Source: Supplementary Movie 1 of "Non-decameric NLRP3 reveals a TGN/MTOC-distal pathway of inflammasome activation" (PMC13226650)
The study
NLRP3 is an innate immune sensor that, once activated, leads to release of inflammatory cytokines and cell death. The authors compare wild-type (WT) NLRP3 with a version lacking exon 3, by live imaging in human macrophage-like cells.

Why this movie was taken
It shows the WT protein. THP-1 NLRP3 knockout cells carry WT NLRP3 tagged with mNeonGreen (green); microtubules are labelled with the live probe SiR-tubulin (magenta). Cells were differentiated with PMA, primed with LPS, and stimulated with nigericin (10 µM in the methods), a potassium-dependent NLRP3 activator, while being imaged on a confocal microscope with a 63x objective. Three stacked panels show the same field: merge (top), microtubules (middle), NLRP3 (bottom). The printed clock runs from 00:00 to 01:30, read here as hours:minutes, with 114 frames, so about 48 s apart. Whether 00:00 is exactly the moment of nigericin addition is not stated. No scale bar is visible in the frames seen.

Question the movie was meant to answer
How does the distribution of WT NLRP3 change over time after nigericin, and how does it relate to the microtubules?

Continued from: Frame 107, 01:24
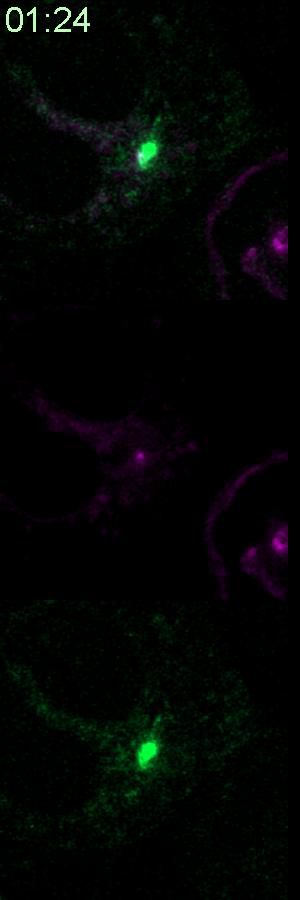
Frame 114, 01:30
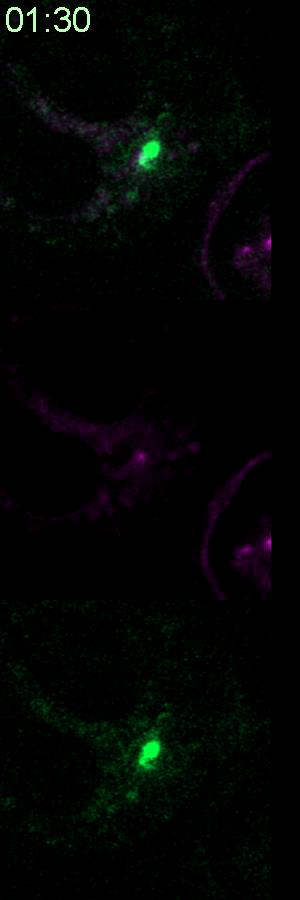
The speck-bearing cell ends the movie holding its late state: WT NLRP3 remains one compact, elongated core about 69 minutes after it appeared, and no microtubule array regrows. The small tubulin focus stays at the core's edge, with only frame-to-frame fluctuation in brightness, so a centrosome-like remnant probably still marks this site. Rounded tubulin patches in the surrounding haze may be short remnants or probe in vesicles. A faint NLRP3 patch also stays separate from the core, and a weak residual pool persists, so recruitment never became complete.

In the neighbour, the kinked peripheral arc relaxes into a smoother curve by 01:29–01:30, which supports reversible bending of the cell edge or cortical bundle over breakage.

Over the whole movie, WT NLRP3 went from perinuclear, probably membrane-bound structures to a single core at the microtubule hub while the array was intact. The cell then swelled at once and lost most of its diffuse NLRP3 within about ten minutes, and the core outlived first this and then the array. The sequence fits an active inflammasome driving pyroptosis, though no caspase-1, gasdermin or death marker tests it. Maintenance of the core probably does not need a dense array; whether assembly does remains untested here.

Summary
NLRP3 senses potassium loss, which nigericin causes, and active NLRP3 can assemble an inflammasome. At 00:00 WT NLRP3 is partly diffuse and partly in a ring and patch at the microtubule convergence, probably on Golgi or endosomal membranes. From 00:04 to 00:15 this compartment fragments and remodels into puncta, strands and hollow rings, as expected of swelling vesicles. These structures leave view by 00:18, probably partly through a focus change, as the cell's margin grows ragged. Around 00:20–00:21 NLRP3 appears as one dominant cluster at the probable MTOC, and this core persists to 01:30.

Within a minute of the cluster the cell balloons: from 00:21 to 00:24 its margin spreads far beyond its old position and the dark areas, probably nuclear lobes, round up. Peripheral NLRP3 falls by about 80% by 00:28, while a neighbouring NLRP3-expressing cell does not dim. The swollen region collapses back by about 00:36. This fits pyroptosis, but no death marker is present.

The array is polymerized when the core appears. It weakens gradually through the following half hour, dissolves near the hub around 00:54–01:00 and is largely gone by 01:12, leaving haze and a small tubulin focus beside the core.

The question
The movie answers this partly. In one cell, WT NLRP3 clearly changes from perinuclear rings and puncta plus a diffuse pool (00:00–00:15) to a single core at the microtubule hub (from 00:21; clear at 00:27 and 00:36). The core overlaps the hub while microtubules are intact, then remains after the array is lost (01:00–01:30), so its maintenance probably does not need a dense array. How it forms is unclear: NLRP3 structures are out of view just beforehand, and no transport or merging is resolved. The abrupt change at 00:21 belongs to this cell, not the whole field. The movie alone cannot show whether microtubules are required for assembly, whether the core is active, or how WT differs from the exon 3-lacking form.

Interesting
First, hollow NLRP3 outlines precede the core, clearest at 00:12–00:15. NLRP3 may coat swollen Golgi or endosomal vesicles that later supply the core; nigericin-induced vesicles carrying NLRP3 are known (PMC9402428). I am moderately sure of the membranes, unsure of supply. Fast z-stacks with TGN46, PI4P and endosomal markers, plus photoconvertible NLRP3, would test both.

Second, swelling and loss of diffuse NLRP3 follow the cluster within about a minute, and similar swelling accompanies specks in the companion recordings. I am fairly sure of the swelling, moderately sure that it is pyroptotic, and unsure how much NLRP3 leaked rather than became diluted. A death dye, caspase-1 inhibition, gasdermin D knockout and a second cytosolic marker would separate these.

Third, the array of the dying cell then disappears over about forty minutes, but a small tubulin focus stays at the core's edge to 01:30, while a neighbour with little detectable NLRP3 keeps bright, rearranged tubulin. The core may remain docked against the centrosome. This is moderately likely, but a microtubule remnant would look similar, and probe loss could add to the dimming. Tagged tubulin with centrin or pericentrin labelling would test it.

